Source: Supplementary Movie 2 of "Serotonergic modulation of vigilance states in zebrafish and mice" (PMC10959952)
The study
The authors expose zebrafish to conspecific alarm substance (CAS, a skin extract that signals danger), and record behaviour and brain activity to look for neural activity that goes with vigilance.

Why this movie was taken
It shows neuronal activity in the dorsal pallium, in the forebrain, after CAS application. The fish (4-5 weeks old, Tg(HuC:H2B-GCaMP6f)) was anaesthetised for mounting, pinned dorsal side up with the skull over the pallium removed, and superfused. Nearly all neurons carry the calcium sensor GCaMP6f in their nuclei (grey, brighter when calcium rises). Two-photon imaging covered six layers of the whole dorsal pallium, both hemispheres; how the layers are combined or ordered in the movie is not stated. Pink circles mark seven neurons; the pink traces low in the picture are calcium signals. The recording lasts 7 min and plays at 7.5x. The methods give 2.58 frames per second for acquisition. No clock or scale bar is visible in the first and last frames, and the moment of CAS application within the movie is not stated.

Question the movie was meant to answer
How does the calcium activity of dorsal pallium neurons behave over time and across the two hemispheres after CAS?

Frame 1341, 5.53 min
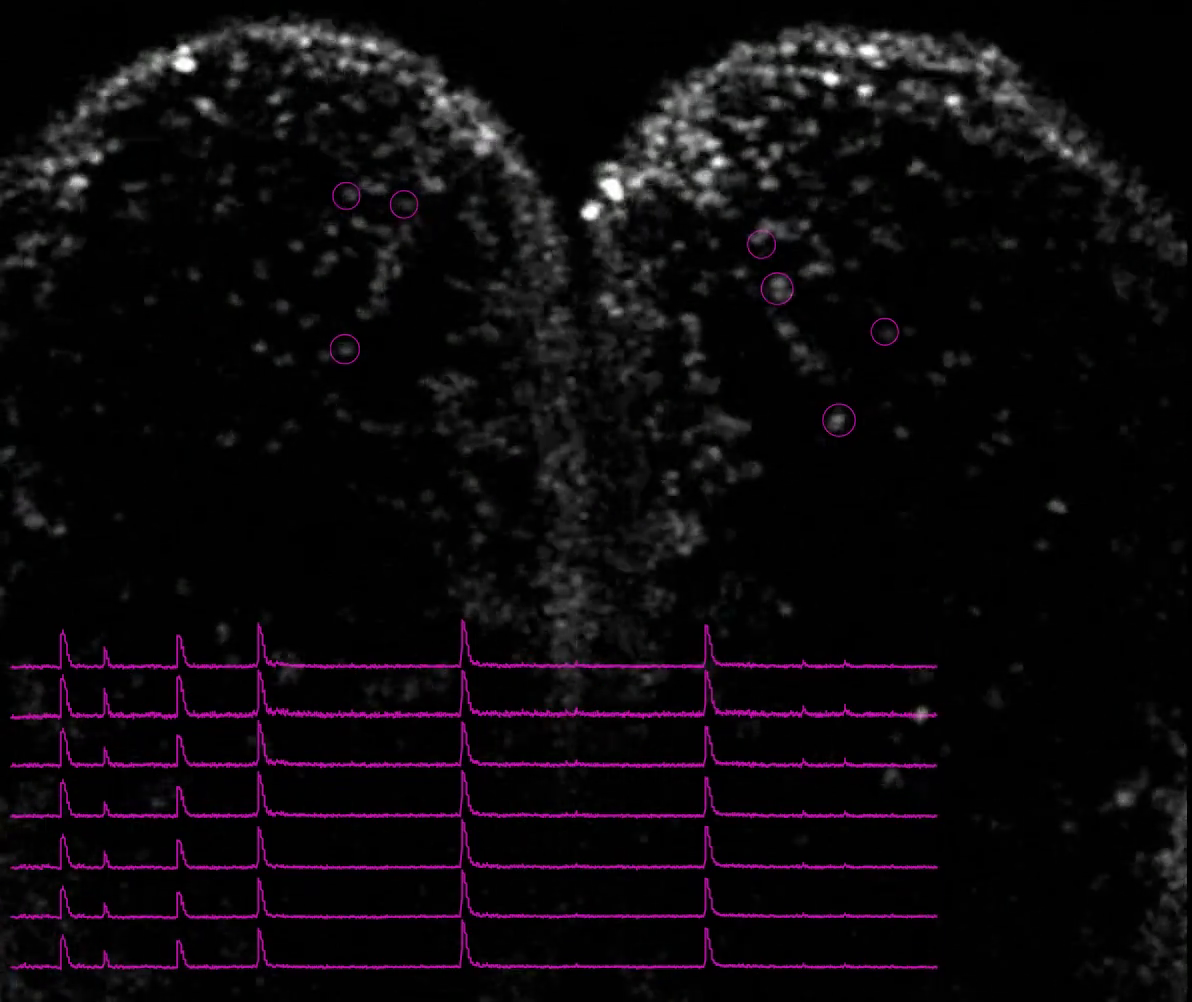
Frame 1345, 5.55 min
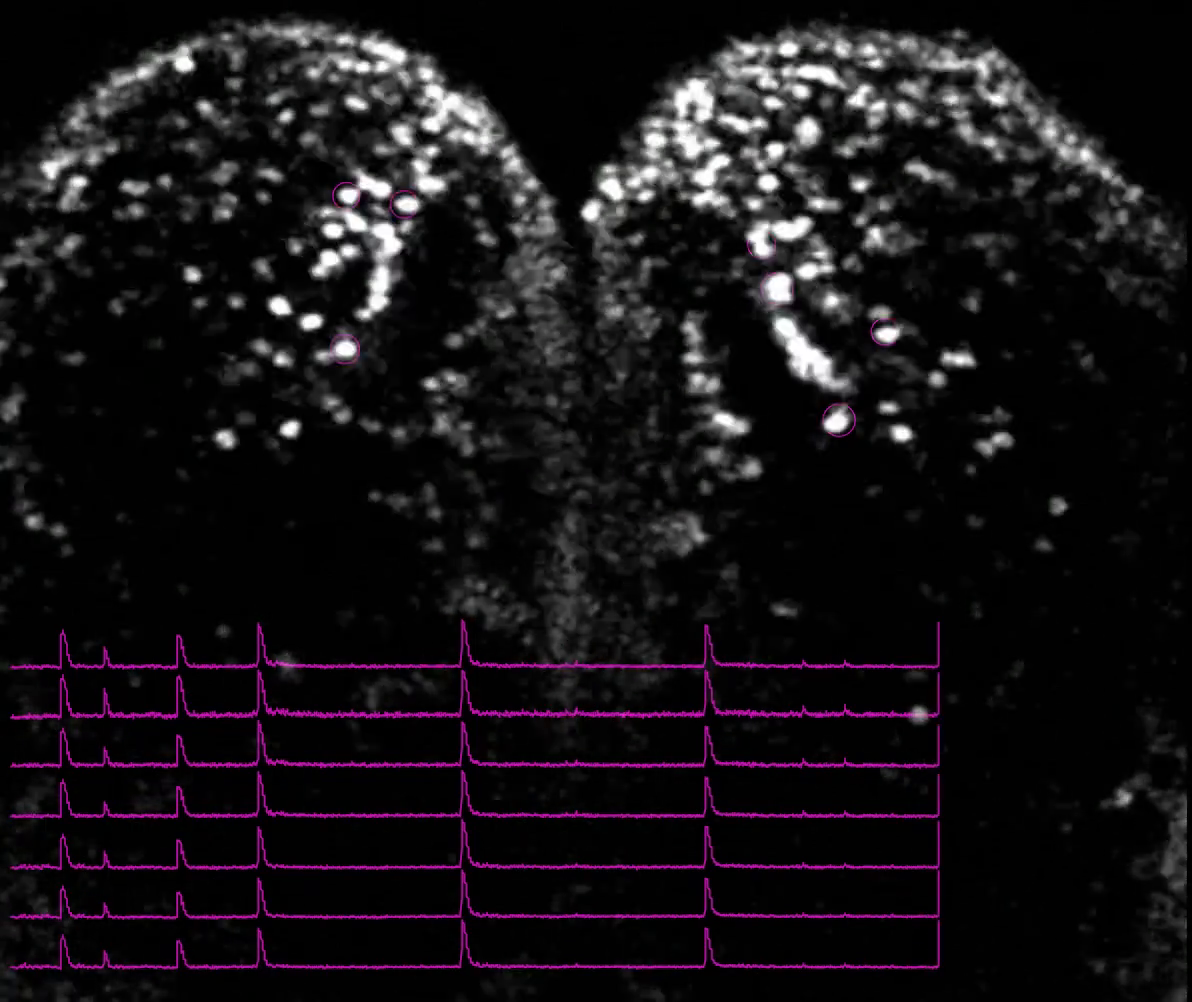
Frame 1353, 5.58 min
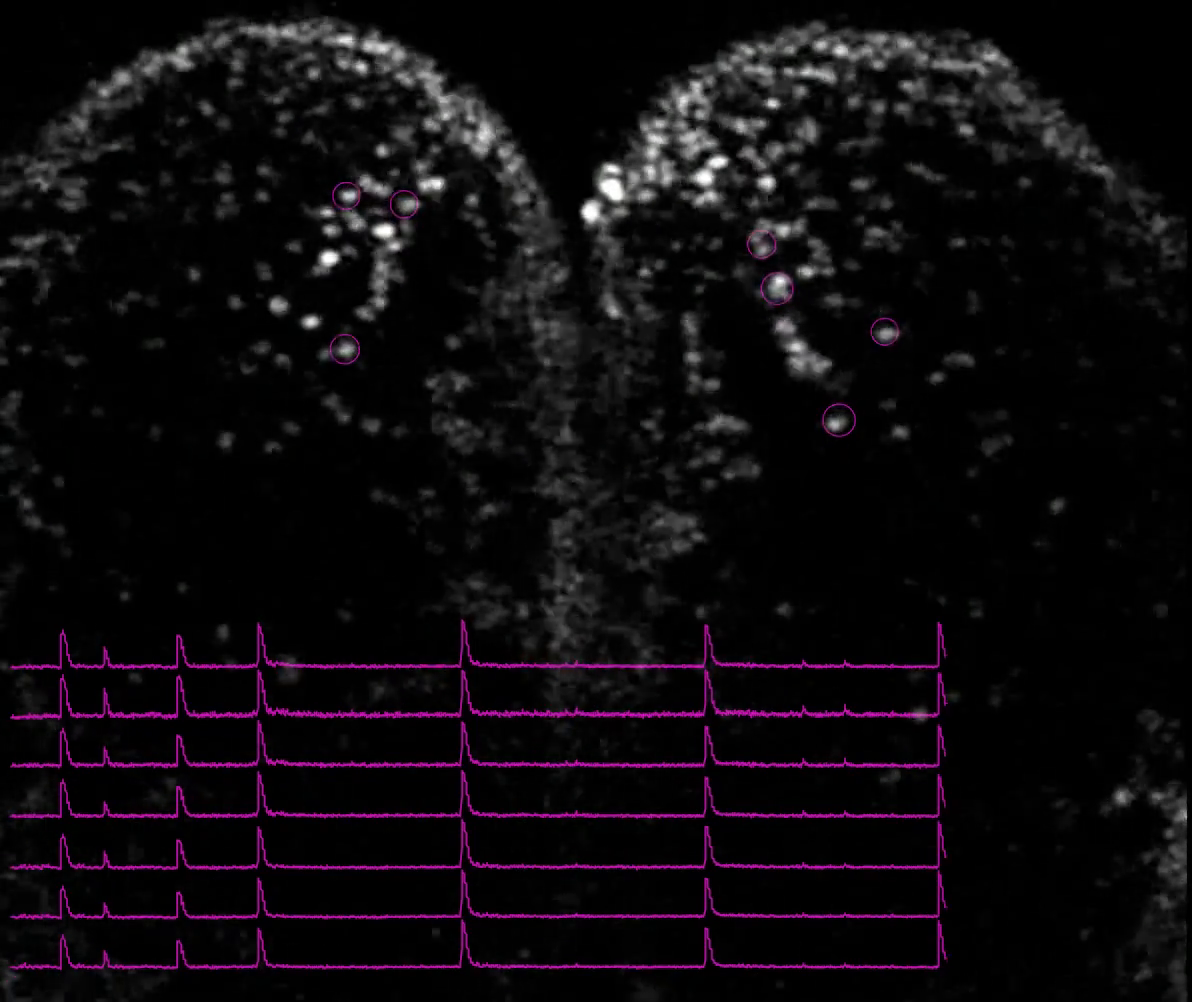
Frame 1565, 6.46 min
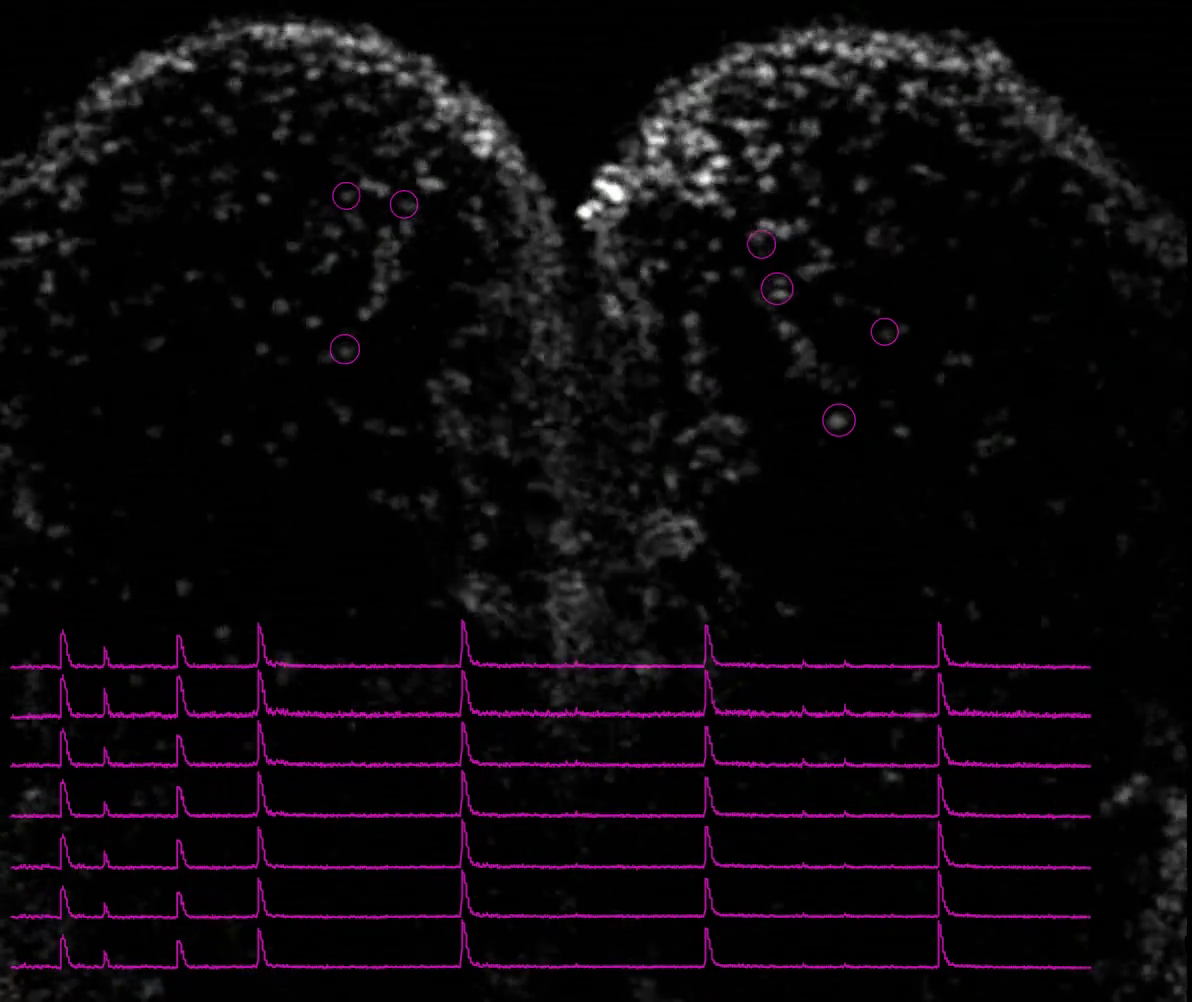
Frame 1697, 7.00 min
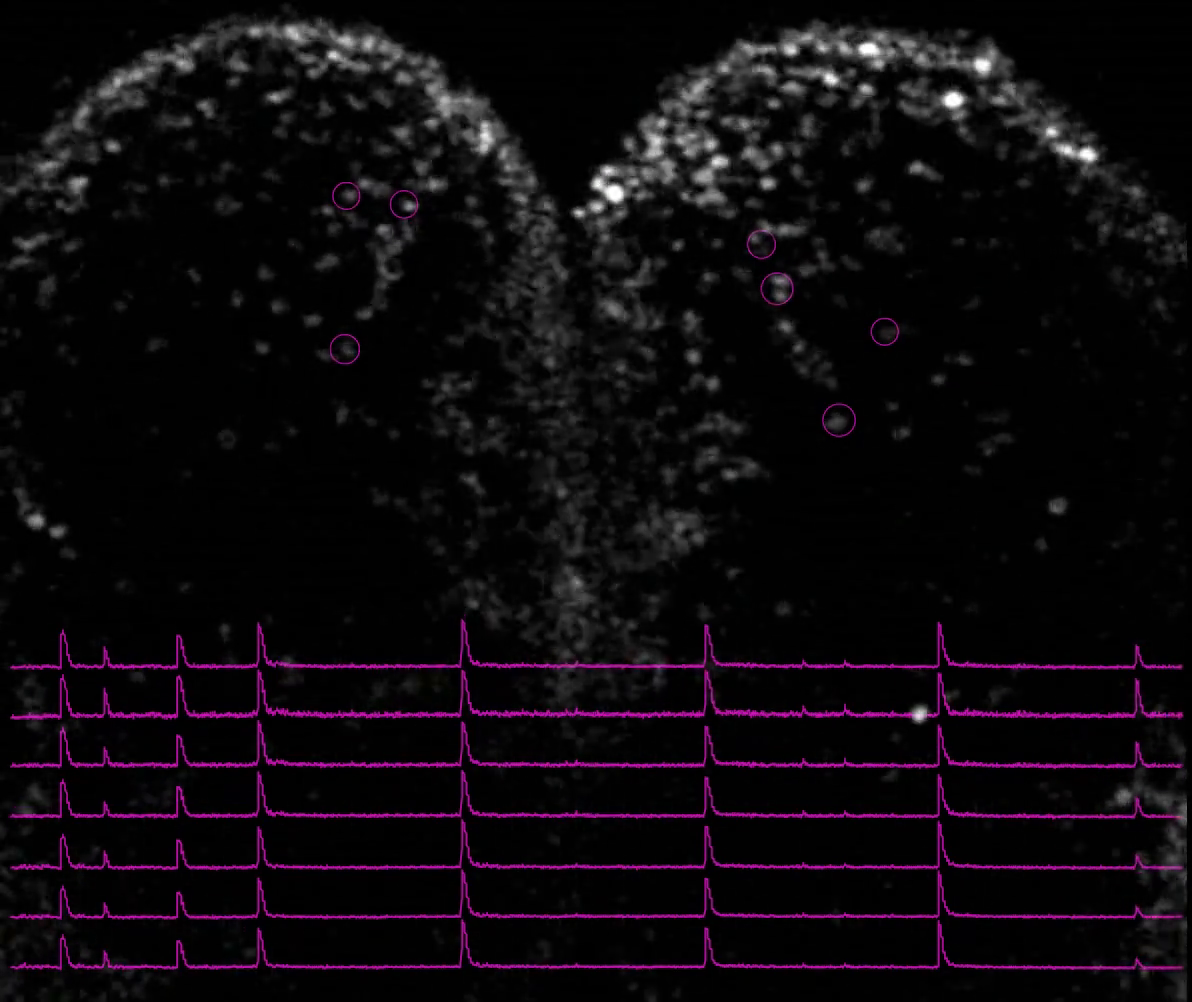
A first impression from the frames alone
A late burst stays on one side after seven bilateral ones. Notes made from the full frames record that near 6.73 min only the upper pair and a few neighbours on the three-cell side flash. The opposite string and circled cells do not change. The same cluster stirs in the two faint ripples near 4.74 and 4.98 min. Interhemispheric synchrony can therefore fail while one side still ignites locally, which argues against a single obligatory bilateral trigger. Inference: each side may have its own excitable focus, joined by commissural coupling or common drive that can fall short.

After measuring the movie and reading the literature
Small late burst is left-heavy, not strictly one-sided
Near the end of the recording a small burst lights 7 of 68 left forebrain neurons and 1 of 42 right ones, and the paper's own figure plots 1 of 15 right neurons rising then, so the burst is strongly lopsided but does not show that one side fires alone or has its own trigger.

What is missing comes first: there is one event in one recording, no other layer's traces, no perturbation, and sampling too slow to say which side leads. The cause of the lopsided burst is untested.

After alarm substance, neurons of the central dorsal pallium fire in shared bursts. At 6.73 min a small burst appears on the left. Two of three left circled cells jump by 144 and 124 grey levels and decay; four of four right circles stay at baseline. Across synchronised cells, 7 of 68 on the left and 1 of 42 on the right respond. The left mean is far outside noise; the right mean is not, being matched by 10.6% of other samples.

The burst is not strictly one-sided. One right cell rises 8.9 MAD; it responds in 7 of 8 bursts and in none of 438 samples elsewhere. It was picked out afterwards, and 6 of 103 control windows also hold a right responder, so alone it is weak. The source figure adds support. The second block of Fig. 2d is this recording, its peaks fitting the movie's within 1.2 s, with a solitary right cell's private flashes matching right row 3. There, three of 15 left rows rise clearly, two slightly, and one of 15 right rows clearly. The reader's refuting condition is met by a neuron, not by a matching group.

I first read this as the bottom of one graded bilateral series. One test went against that. The small burst at 0.56 min recruited 11 left and 8 right cells; at 6.73 min 5 of the 11 left cells fired again but 0 of the 8 right cells (P = 0.045, neighbouring cells not independent). The ripple at 4.98 min is also left only, 3 cells to 0; the one at 4.74 min is within noise. Other tests do not establish a side bias: P = 0.15 by count, 0.105 by amplitude, 0.20 against the 0.56-min burst.

So local left ignition with almost no right partner is seen. A separate focus on each side, or failed commissural coupling, is inference. I give a partial burst of a bilateral network about 65%, separate foci about 25%.

The pink traces mislead: 7 of 7 rise at 6.73 min, though 2 of 7 circled cells do.

Focal starts beneath apparent bilateral synchrony are known in rat cortex, and commissure-coupled foci in mouse hippocampus. What is left as new is this event's side count.

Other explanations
1. Separate focus on each side with coupling that fell short (reader): about 25%. For: 0/8 v 5/11, right mean at noise, left-only ripple at 4.98 min. Against: one right movie cell and one Fig. 2d right row rise in the burst; n = 1 event; never perturbed.
2. Common bilateral drive with side-specific, shifting thresholds: cannot be separated from the favoured reading or fully from rival 1. Right cells responding at 0.56 but not 6.73 min would need thresholds to have shifted.
3. Matching right cells fired in a layer not displayed: open. How layers are combined is unstated; Fig. 2d samples 15 right cells.
4. The right movie cell fired by coincidence: not excluded (6 of 103 control windows have some right responder), but this cell has 0 of 438 outside crossings.
5. Display, motion or focus artefact: under 3%. The rise is confined to cells, decays over several samples, and Fig. 2d plots it.

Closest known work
PMC10959952 (opened): same recording; Fig. 2d plots the event, uncommented. Left over: the left/right count and that 0 of 8 right cells of the previous small burst rejoined.
PMC7835516 (opened), nearest outside paper: rat isoflurane burst suppression. Same: apparently bilateral bursts start focally (68 right, 64 left, 38 ambiguous of 170) and some waves stay local. Differs: rat cortex, anaesthetic, fast imaging, thalamic test.
PMC7854570 (opened): mouse bilateral hippocampal slices; events correlated across sides become independent after commissure cut. Same: two foci joined by a commissure. Differs: tissue, drug, lesion.
PMC6707163 (opened): larval zebrafish; preictal neural synchrony rises only locally. Differs: seizures, no left-right comparison in passages read.
PMC6424556 (opened): larval PTZ imaging; the passage read has no one-sided Dc event.
PMC5567264 (not opened, abstract): unilateral Dl stimulation drives both Dm sides in zebrafish.

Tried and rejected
A strict low-threshold nesting of one bilateral sequence was tested and came out against my first reading (0 of 8 right v 5 of 11 left, P = 0.045); my probability was lowered. Two trace digitisations were spoiled by neighbouring baselines and replaced by; a running-average test on those values is not relied on. The broad pixel count (319 left v 23 right) favours the reader but hides one active cell. Bright right-rim cells at 6.73 min were not counted, as several do not respond in the 5.54-min burst. Fig. 2c circles were not registered to the movie.

